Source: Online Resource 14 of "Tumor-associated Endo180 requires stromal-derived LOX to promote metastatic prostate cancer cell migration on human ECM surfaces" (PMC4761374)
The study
The authors film human metastatic prostate cancer cells on different surfaces, including matrix laid down by human fibroblasts or bone osteoblasts and then stripped of its cells. They test what the collagen receptor Endo180 and matrix crosslinking by lysyl oxidase do in cell shape and migration.

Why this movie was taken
By its caption, it is the control for Endo180 silencing. PC3 cells carrying a non-targeting scrambled shRNA (shSCN) were seeded on decellularized matrix from primary human trabecular bone osteoblasts. The vector also carries coral GFP, but the movie is a single greyscale transmitted-light view with no fluorescence shown. One frame every 30 min for about 24 h (48 frames); played at 6 frames/s. No clock or scale bar is printed; the strip along the bottom edge is not part of the image. The frames carry no label, so the condition rests on caption and file order; some captions in this set are inconsistently numbered.

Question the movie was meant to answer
What shapes do control cells take on this matrix, and how do they move over a day?

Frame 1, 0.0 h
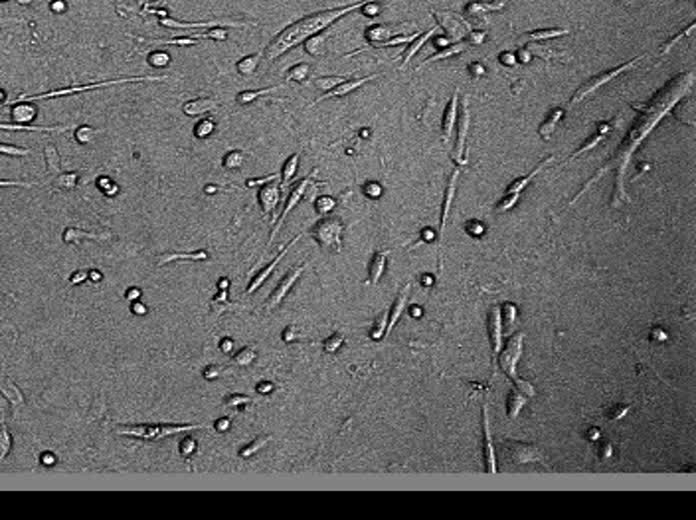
These are PC3 prostate cancer cells gripping a collagen-rich matrix that bone osteoblasts built before being stripped away. Cells on such a substrate normally bind collagen through integrins, push out actin-driven protrusions and pull themselves forward with actomyosin. Endo180 is a recycling receptor that binds and internalises collagen; in osteosarcoma cells it sits at cell-matrix contacts and promotes migration through Rho-ROCK contractile signalling [PMC4819699]. Lysyl oxidase crosslinks collagen and so stiffens the fibres. Because the scrambled shRNA should leave Endo180 in place, this movie provides the baseline shape and movement against which silencing is judged.

At the start the population is mixed. Many cells have already attached and stretched into thin spindles with long tapering ends, while a few are flat and broad, such as the ragged-edged cell beside the central spindle group. Neighbouring spindles often lie parallel, with the shared direction differing between regions, which suggests that they are reading local fibre orientation, although the fibres themselves are barely resolved and neighbours could also align them. Many others are round and refractile, so weakly spread; one frame cannot say whether they are still settling, dividing or dying. A few much larger elongated cells, at the top and upper right, are probably giant PC3 cells, since similarly outsized cells appear among PC3 on bare plastic in the same study; osteoblasts that survived stripping are not excluded. Movement cannot yet be judged.

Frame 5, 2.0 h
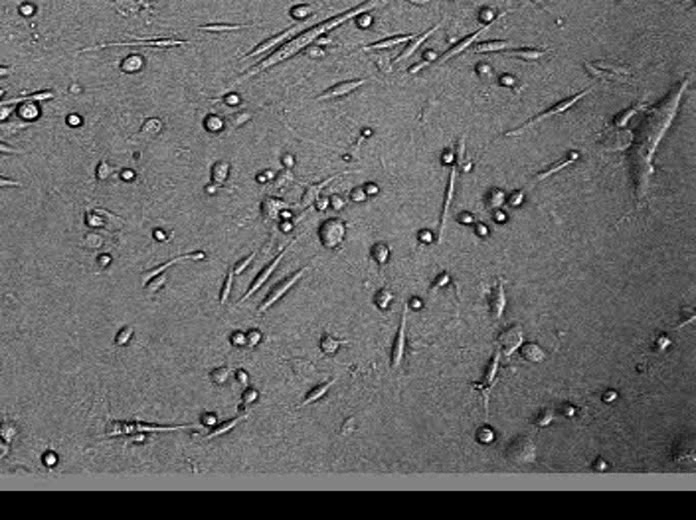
The cells switch rapidly between gripping the matrix and letting go, and at least one round cell proves to be mitotic. Right of centre it stays round for the first hour, pinches in two at 1.5 h and leaves two separate daughters by 2 h, both still rounded.

Rounding is not always division, though: two touching spindles near that cell pull in within half an hour, one trailing a thin tail, then part and stay round, probably because adhesions released under actomyosin tension. To their upper right, a spindle shortens, then re-extends toward the lower left along nearly its original axis, a contract-and-extend style of crawling that fits fibre guidance. The central parallel spindles also keep their direction.

The ragged flat cell compacts only by 2 h, perhaps entering mitosis. The giant cell on the right withdraws its thin processes and broadens, so it is alive, but its identity remains open.

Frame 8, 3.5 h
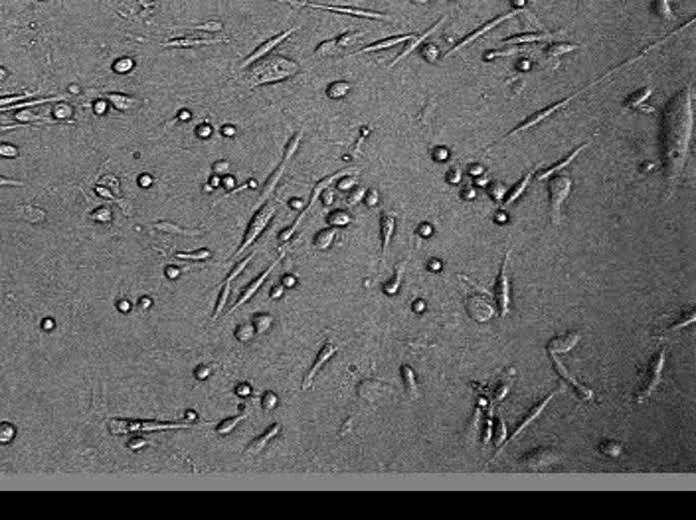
The cells keep cycling between stretched and contracted states, and a second mitosis completes. The large compacted cell beside the central spindles, probably the ragged flat cell noted earlier, stays round at 2.5 h, is paired by 3 h and by 3.5 h has two separating daughters that are starting to elongate.

Release can be abrupt: the long vertical spindle right of centre collapses to a short oval within half an hour, faster than its neighbours lengthen. Toward the upper right, a spindle grows a very long, thin process over 1.5 h while its body creeps the opposite way along the same axis. That suggests a fibre-guided cell whose rear adhesions hold, although a neighbour's overlapping process may exaggerate the length. The central group gains spindles along its established axis, strengthening the case for matrix guidance.

The giant cell at the top draws in its long ends and becomes a broad oval, so it too is alive and contractile; this does not settle whether it is PC3 or osteoblast.

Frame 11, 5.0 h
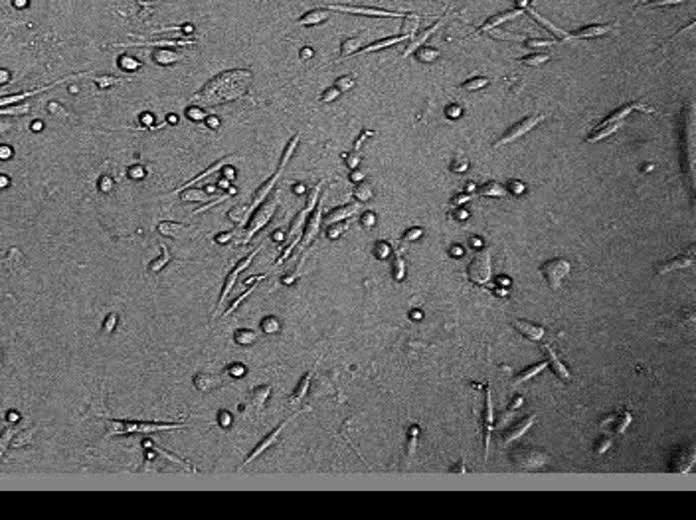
The cells appear to take direction from their surroundings but crawl in bouts limited by how quickly the rear lets go. Beside the central spindles, two rounded cells, probably the second mitosis's daughters, elongate along the group's axis by 4.5 h. Cells re-spreading from a round state adopt the local direction, which fits fibre guidance, though neighbours could also align them.

Toward the upper right, the long process persists at 4 h, is gone by 4.5 h, and its cell then shortens and thickens slightly farther down the axis. That supports a held rear finally releasing, although a remnant at the frame edge suggests a neighbour supplied some of its length. Another spindle glides the opposite way and settles alongside a cell. A central spindle lengthens until 4.5 h, then rounds up within half an hour.

Nearby, a broad, fan-like cell travels downward without becoming a spindle, so this control population also moves in a flatter mode. The upper giant cell crawls leftward.

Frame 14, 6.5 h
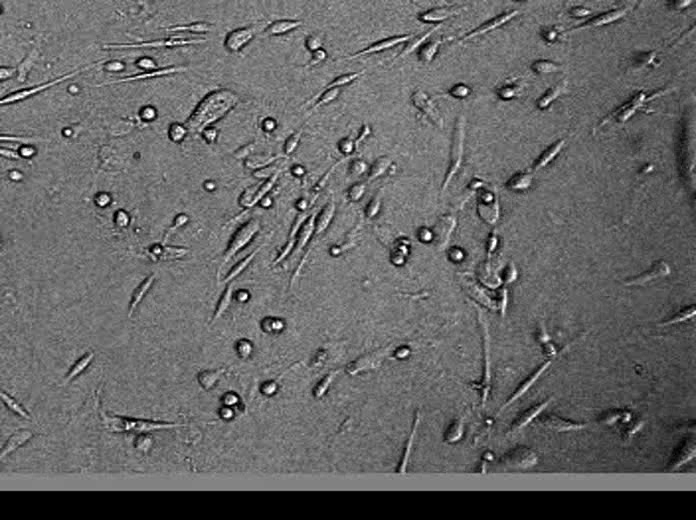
The cells combine fibre-like spindle crawling with a flatter, less constrained movement, and they meet often without necessarily forming stable groups. The vertical spindle at lower right first sends a thin process upward by 5.5 h. The process then thickens while the body advances and the lower tail withdraws, so protrusion precedes body transport, probably through actin-driven extension followed by actomyosin pulling.

The fan-like cell noted earlier continues downward, then turns toward a second broad cell coming the other way, and by 6 h they overlap. Such turning suggests that flat cells are less tied to one axis.

Contact can mimic division. At left, two rounded cells touch at 5.5 h and are apart again by 6.5 h, with no gain in number. Below the central spindles, however, one round cell becomes two-lobed at 6.5 h while its neighbours remain accounted for, so it is probably dividing.

The central group keeps its shared direction even as its longest spindle shortens.

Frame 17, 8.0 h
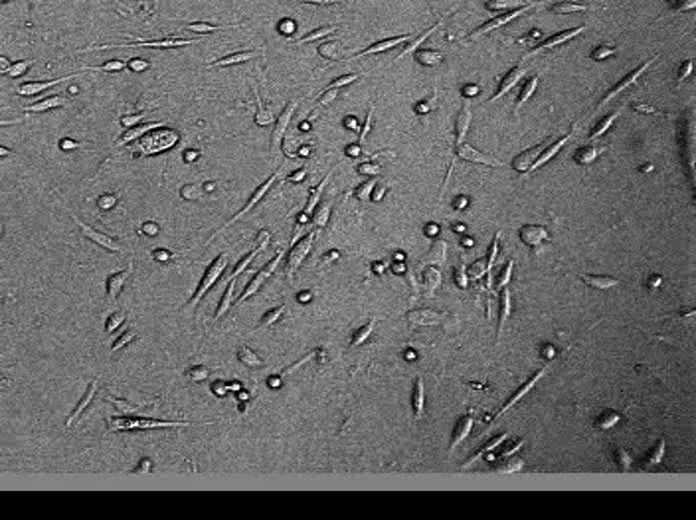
Control cells combine frequent division with locomotion that does not depend on one shared track. The two-lobed cell below the central spindles was indeed dividing: it pinches at 7 h, separates by 7.5 h, and by 8 h one daughter appears stretched along the group's axis while the other stays round, so newborn cells can regain local polarity within an hour. Right of centre, another round cell becomes a close pair by 7 h, and its daughters remain round an hour later.

A flat cell meets the vertical spindle near 7 h, crosses it by 7.5 h and emerges on the far side, pointing across the spindle's axis. Contact neither stops it nor aligns it, so neighbours alone probably do not impose direction.

The giant upper-left cell rounds at 7 h, then re-spreads as one oval farther left and down by 8 h. Here rounding was probably contractile release during migration, since no division followed.

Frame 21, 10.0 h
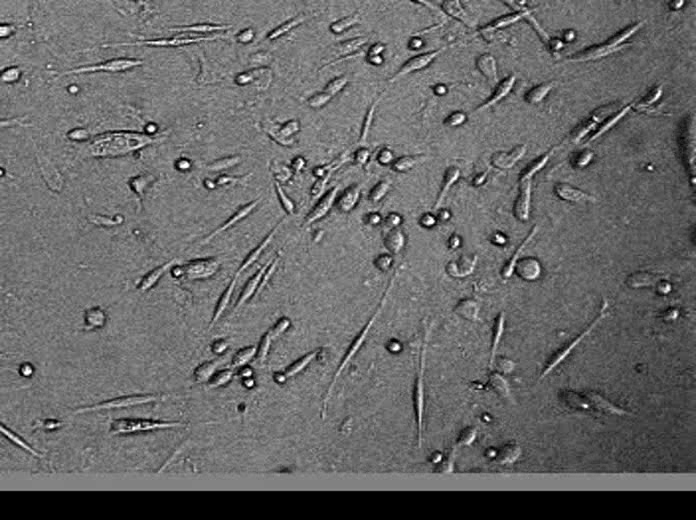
The cells now separate the steps of crawling clearly: a tip holds while the body is hauled toward it. The vertical spindle that the flat cell crossed leaves its lower tip nearly fixed from 8.5 to 10 h while its thick body slides down and the process shortens. This suggests firm front adhesions with actomyosin contraction behind them. The diagonal spindle at lower right instead shortens by 8.5 h, creeps up its axis, then re-extends forward by 10 h.

Two short spindles below centre stretch steadily at both ends into very long, thin cells, so extension takes hours, unlike the abrupt collapses seen earlier. Prolonged grip at both ends probably limits their net movement.

The giant upper-left cell re-elongates farther left, supporting contractile release rather than mitosis. Near the top, a large round cell probably divides, appearing paired at 8.5 h and separated by 9 h. A broad cell at right becomes a smooth disc without dividing; whether it is preparing for mitosis or is damaged remains unclear.

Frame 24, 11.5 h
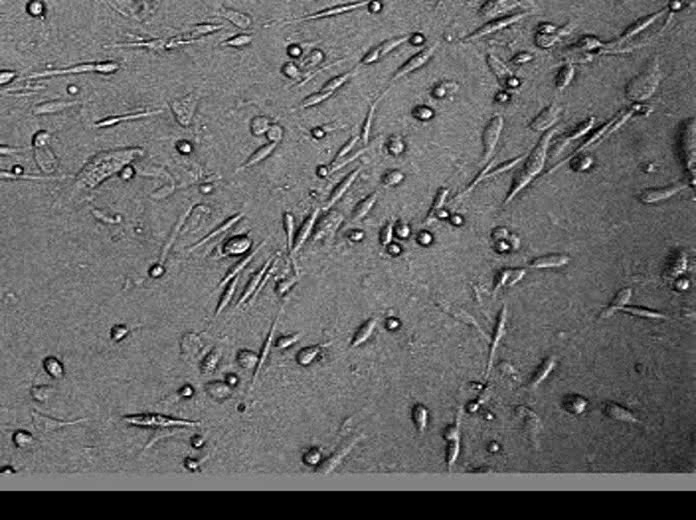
Slow extension and sudden release now set the rhythm of movement, and mitosis interrupts it. The two very long cells below centre both let go. One holds its full length to 10.5 h, then recoils to a short spindle around its own body by 11 h, so both ends probably detached under actomyosin tension. The other draws in its upper tail progressively while its body slides down, becoming oval by 11.5 h. The diagonal spindle at lower right touches a flat cell with its upper tip at 10.5 h, then collapses toward its lower end. Contact may have triggered this, but spontaneous release fits too.

The smooth disc, probably the cell whose fate I left open, was mitotic rather than damaged: it is two-lobed at 11 h, and two bodies are elongating by 11.5 h. A spindle above it rounds up, stays tethered by a thin thread, and probably divides by 11.5 h.

In the central group, rounded cells re-spread along the established axis, again favouring local guidance.

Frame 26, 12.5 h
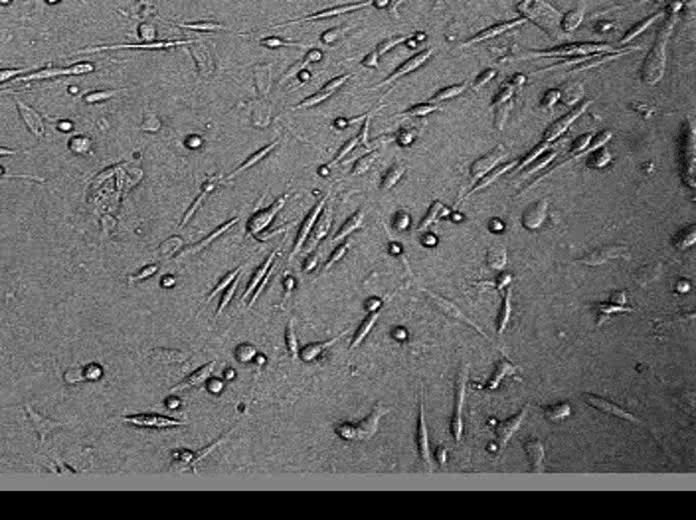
The matrix seems to set an axis for these cells but not which way they travel along it. Right of centre, a thick spindle withdraws its lower tail and hauls its body up the diagonal, while a neighbouring club-shaped cell slides down nearly the same axis, flattening by 12.5 h. Fibre guidance would do this, since an aligned fibre supports movement both ways and the cell's own front-rear polarity must choose.

Just above them, two rounded cells become short ovals at 12 h and tapered spindles lying end to end by 12.5 h. Near the bottom, an oval stretches into a long vertical spindle over the same hour, so extension does not always take hours, as I suggested earlier. Release remains quick: the vertical spindle at lower right loses its long lower tail by 12 h.

A clustered group right of centre also splits, one broad cell moving away from a rounded partner that barely moves, so contact remains temporary.

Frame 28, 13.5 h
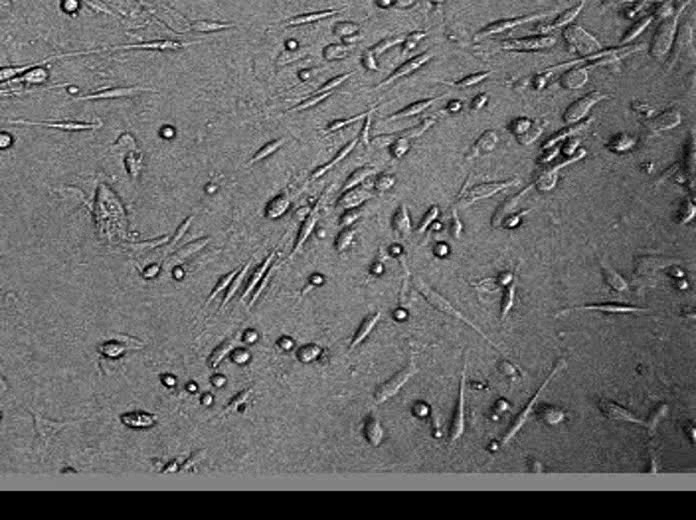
The cells now stretch as quickly as they let go, so my contrast between slow extension and sudden release does not hold as a rule. At the right, a compact, branched cell pulls out into a long, thin spindle by 13 h, and at lower right a short cell lengthens into a straight diagonal one by 13.5 h. Their different axes suggest that each follows local fibres, or its own polarity, rather than one common cue.

Release runs in parallel. The granular spindle at lower left shortens by 13 h almost without moving, so contraction without a held front yields little travel. Below centre, two touching elongated cells round up and separate, again resembling division without being one. By contrast, a round cell at far right becomes a close pair by 13 h, probably a real mitosis.

The upper-right bundle loosens as members shorten or slide along its axis, while four central spindles barely move: shared alignment does not require shared motility.

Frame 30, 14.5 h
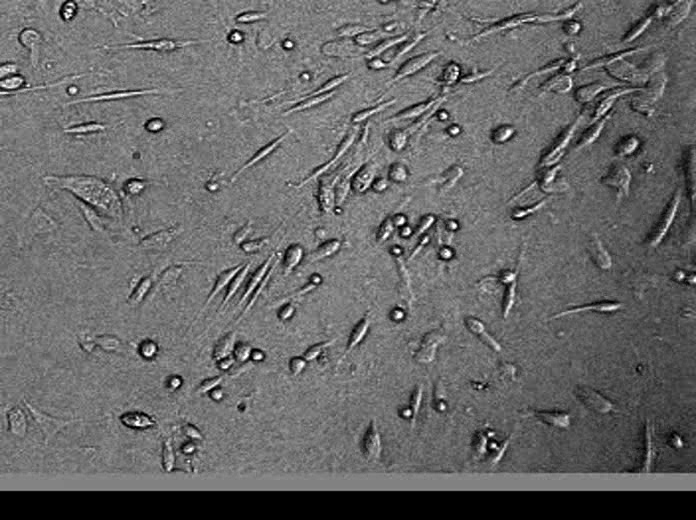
The control cells gather into lines by spreading along a shared axis, though no stable junctions need hold them together. At upper right, the compact, touching cells stretch along one diagonal by 14 h and lie nearly end to end by 14.5 h, so the loosening I described there was not lasting. A round cell at the lower end becomes a spindle on nearly the same diagonal within half an hour. A common fibre track would explain this, although cell contact could contribute. Just to the right, a flat cell overlaps a rounded one at 14 h and emerges below it by 14.5 h, again passing through contact.

Recoil keeps the local axis: the long upper-left spindle collapses toward its right end by 14 h, then re-extends horizontally. Below centre, the very long diagonal cell instead draws its upper process in over the hour as its body moves down the axis, which suggests gradual rear release. The giant left cell pushes a broad process toward the upper left, while the four central spindles hold still.

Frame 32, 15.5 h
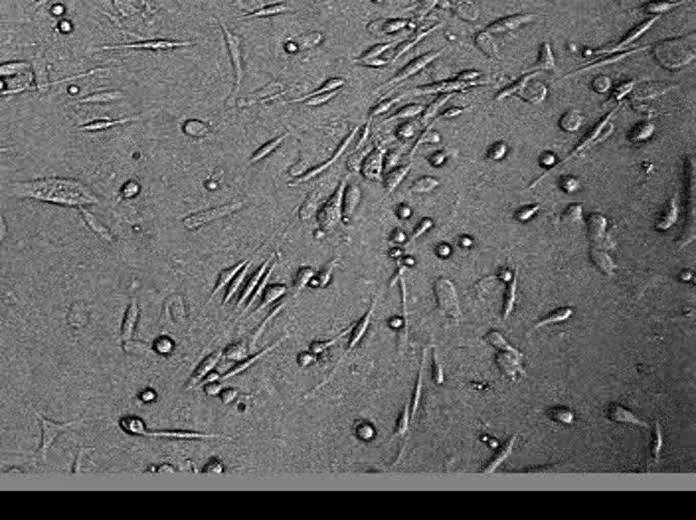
The line of cells at upper right breaks apart again, which strengthens the view that no lasting junctions hold it together. By 15 h a gap opens below the two upper members. By 15.5 h one spindle sends a long, thin process down the same diagonal, while rounded cells lie beside it. The cells therefore seem to share a path, probably a fibre, rather than a structure.

Below centre, a short spindle lengthens at both ends, mainly through a thin lower tail that about doubles by 15 h, while its body hardly moves, so extension alone does not carry a cell forward. To its right, the flat diagonal cell that had drawn in its upper process instead meets another flat cell at 15 h and shortens by 15.5 h. The giant left cell does advance: its body follows the broad process leftward and narrows into a spindle, as expected if actomyosin contraction hauls it toward a gripping front.

At right, flat cells converge and overlap. Near the top left, a flat cell lies across its horizontal neighbours, so one matrix axis does not bind every cell. A two-lobed cell at the upper-left edge separates into two round bodies, probably daughters.

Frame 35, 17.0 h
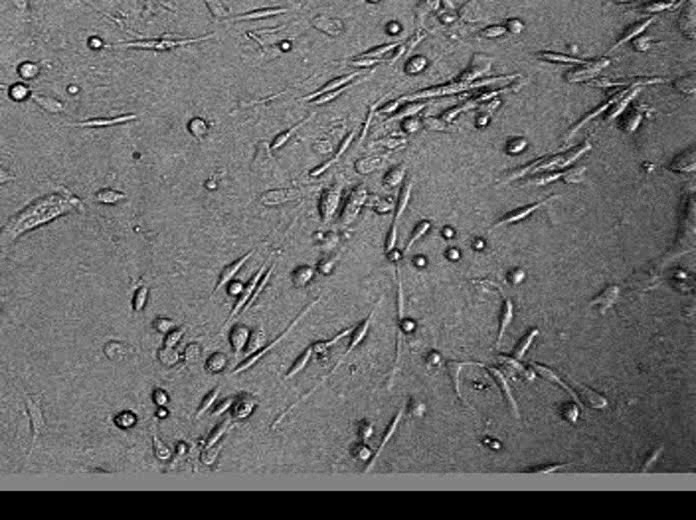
The cells move readily between the round, spindle and flat states, so these look like phases of one cell's behaviour rather than separate populations. At upper right, a round cell beside the long diagonal spindle becomes a close pair by 16 h. It probably divides, and the pair spreads along roughly that diagonal until, by 17 h, long parallel spindles occupy the spot. Just below, an oval cell lengthens at both ends while its body stays nearly in place, as expected when opposing adhesions balance contraction.

The overlapping flat cells at right part by 16 h and crawl off separately. At lower right, by contrast, meeting flat cells draw out into thin, curved processes pointing several ways, so no single fibre axis dominates there.

One of the four quiet central spindles rounds up in place by 17 h without displacing its neighbours, either released or entering mitosis. Two other round cells become pairs, at left by 16 h and near the bottom by 16.5 h, probably divisions. The giant cell swings from horizontal to diagonal as it moves leftward.

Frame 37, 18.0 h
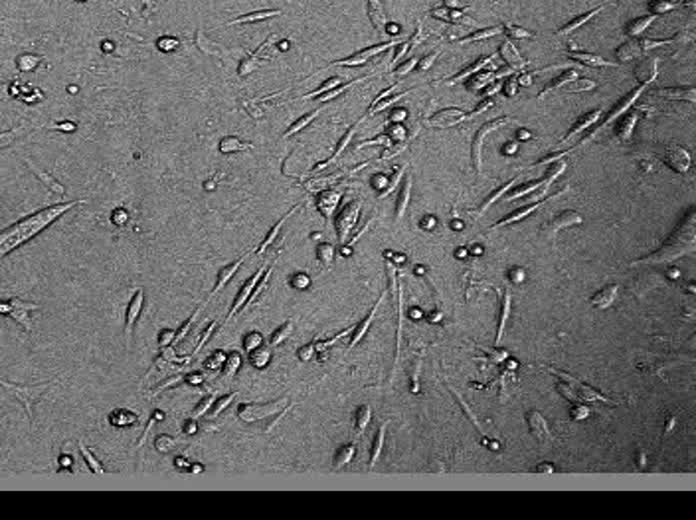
A spindle that draws itself round can mean mitosis as well as release, and the cells now show both. The long horizontal spindle at upper left holds its length to 17.5 h, then by 18 h is a bright, faintly two-lobed body near its own midpoint, so it is more likely entering division than simply letting go at both ends. The spindle below it shortens by 17.5 h and shifts leftward, so probably only its right end released. The long diagonal cell below centre collapses abruptly after 17.5 h.

In the central group, the round cell noted earlier is a beaded strip along the shared axis by 17.5 h. By 18 h its place is empty and a spindle lies just beyond it on that axis, so it either re-spread and slid out or divided end to end. Near the top, a bundle shortens into a compact cluster, while the diagonal line at upper right stays stretched.

A round cell beneath the cluster becomes a pair by 18 h, probably a division. A round cell at the upper-left edge erupts into small blebs, as apoptosis or a blebbing division would produce. A giant cell pushes long processes back in at the right edge, and the giant left cell straightens into a smooth, tapered spindle.

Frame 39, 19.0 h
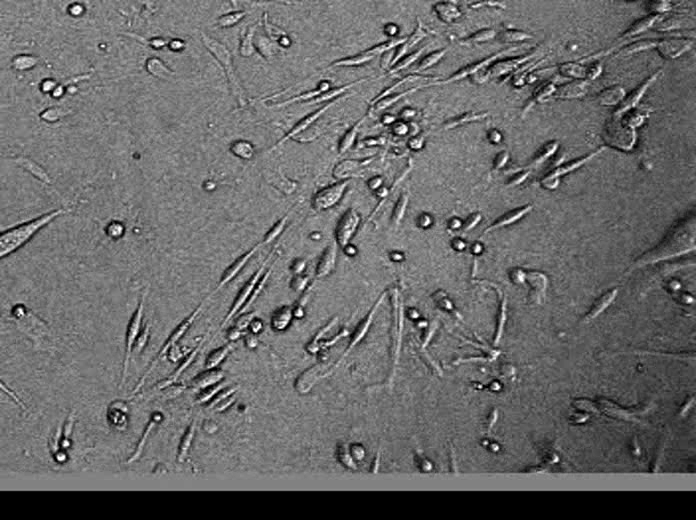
Flat cells now cover ground steadily while spindles mostly extend and recoil along their axis. At far right, a broad cell glides leftward in both half-hours, cutting across the local diagonal, and a pale curved cell right of centre moves down until it reaches a round one. A broad lamella probably grips many sites and needs no single fibre.

The diagonal line at upper right disperses. Its long spindle loses the lower tail by 18.5 h and recoils toward its upper end. Below, another draws down to a short oval by 19 h, while a neighbour sends a thin process up to the broad cell. The newborn pair here has parted, one elongating and the other still round.

Two more cells are paired by 18.5 h: one beside the central group, and the rounded horizontal spindle at upper left, whose daughters lie along its old axis. The blebbing cell near it gives way to two smooth cells by 18.5 h, so the blebs probably accompanied division. At lower left, by contrast, a cell is probably dying: the granular former spindle, which shortened at 13 h and never stretched again, is dark and round at 18.5 h and by 19 h a shrunken granular clump with a pale blister.

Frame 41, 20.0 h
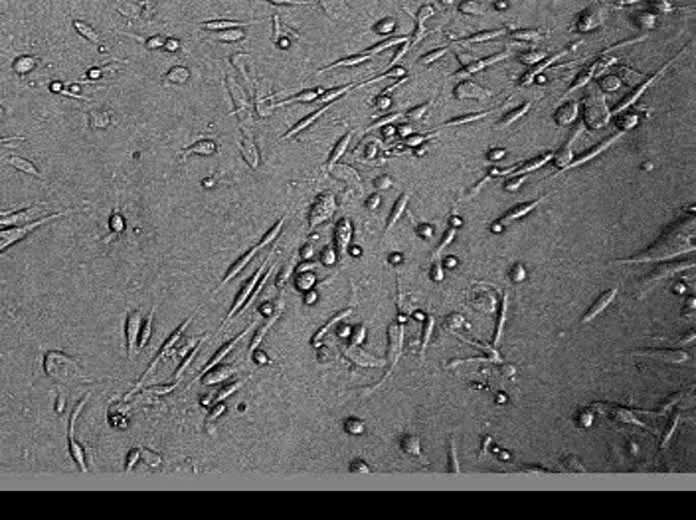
The contrast between lamella-led and process-led crawling becomes clearer. At far right, the broad cell glides leftward and upward, narrowing to an oval as it leaves its rounded partner behind, so that contact did not hold it. The thin process that had reached toward it is now followed by its own cell body: by 20 h the cell is a long spindle farther up the diagonal, as expected when actomyosin hauls a cell toward a gripped front.

Below centre, the long diagonal cell loses its upper grip by 19.5 h and recoils toward its lower end, while the vertical cell beside it stays extended. At the lower-left edge, a round cell is replaced by a broad flat one within half an hour, probably by re-spreading.

Among the loose round cells right of centre, an oval one rounds and one re-stretches. The count there rises from five to six, so one may have divided. The giant left cell is leaving the field.

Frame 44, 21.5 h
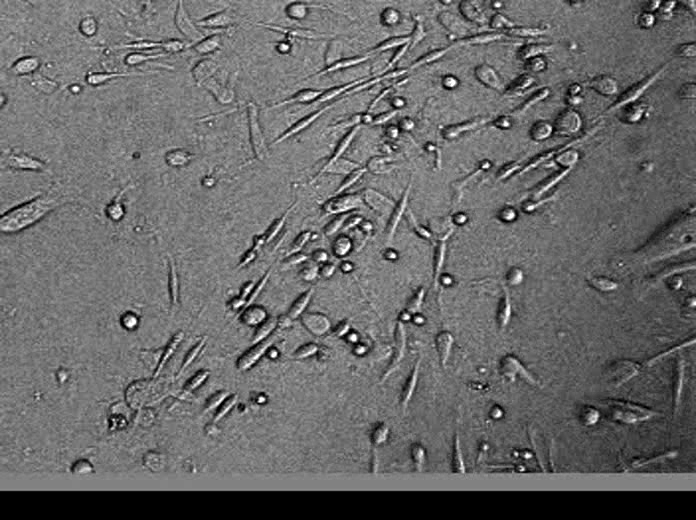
The shared axis of the central group now appears to carry through cell division. Two neighbouring spindles there round up, one by 20.5 h and the other by 21 h. By 21.5 h each spot holds a short pair of cells lying end to end along the old axis, so these are probably divisions. In other adherent cells, retraction fibres left on the matrix orient the mitotic spindle, and that memory could work here; neighbours or the fibres themselves could also align the daughters. Below them, a bright round cell becomes a touching pair, probably another mitosis.

At lower left, a flat cell glides steadily rightward and overlaps the aligned spindles without adopting their axis, again showing that lamella-led cells are less guided. Nearby, a vertical spindle rounds up in place by 21.5 h, either released or entering mitosis. The very long curved cell below centre holds its length to 21 h, then shortens.

A giant cell reappears at the left edge, so the one I described as leaving has probably reversed direction.

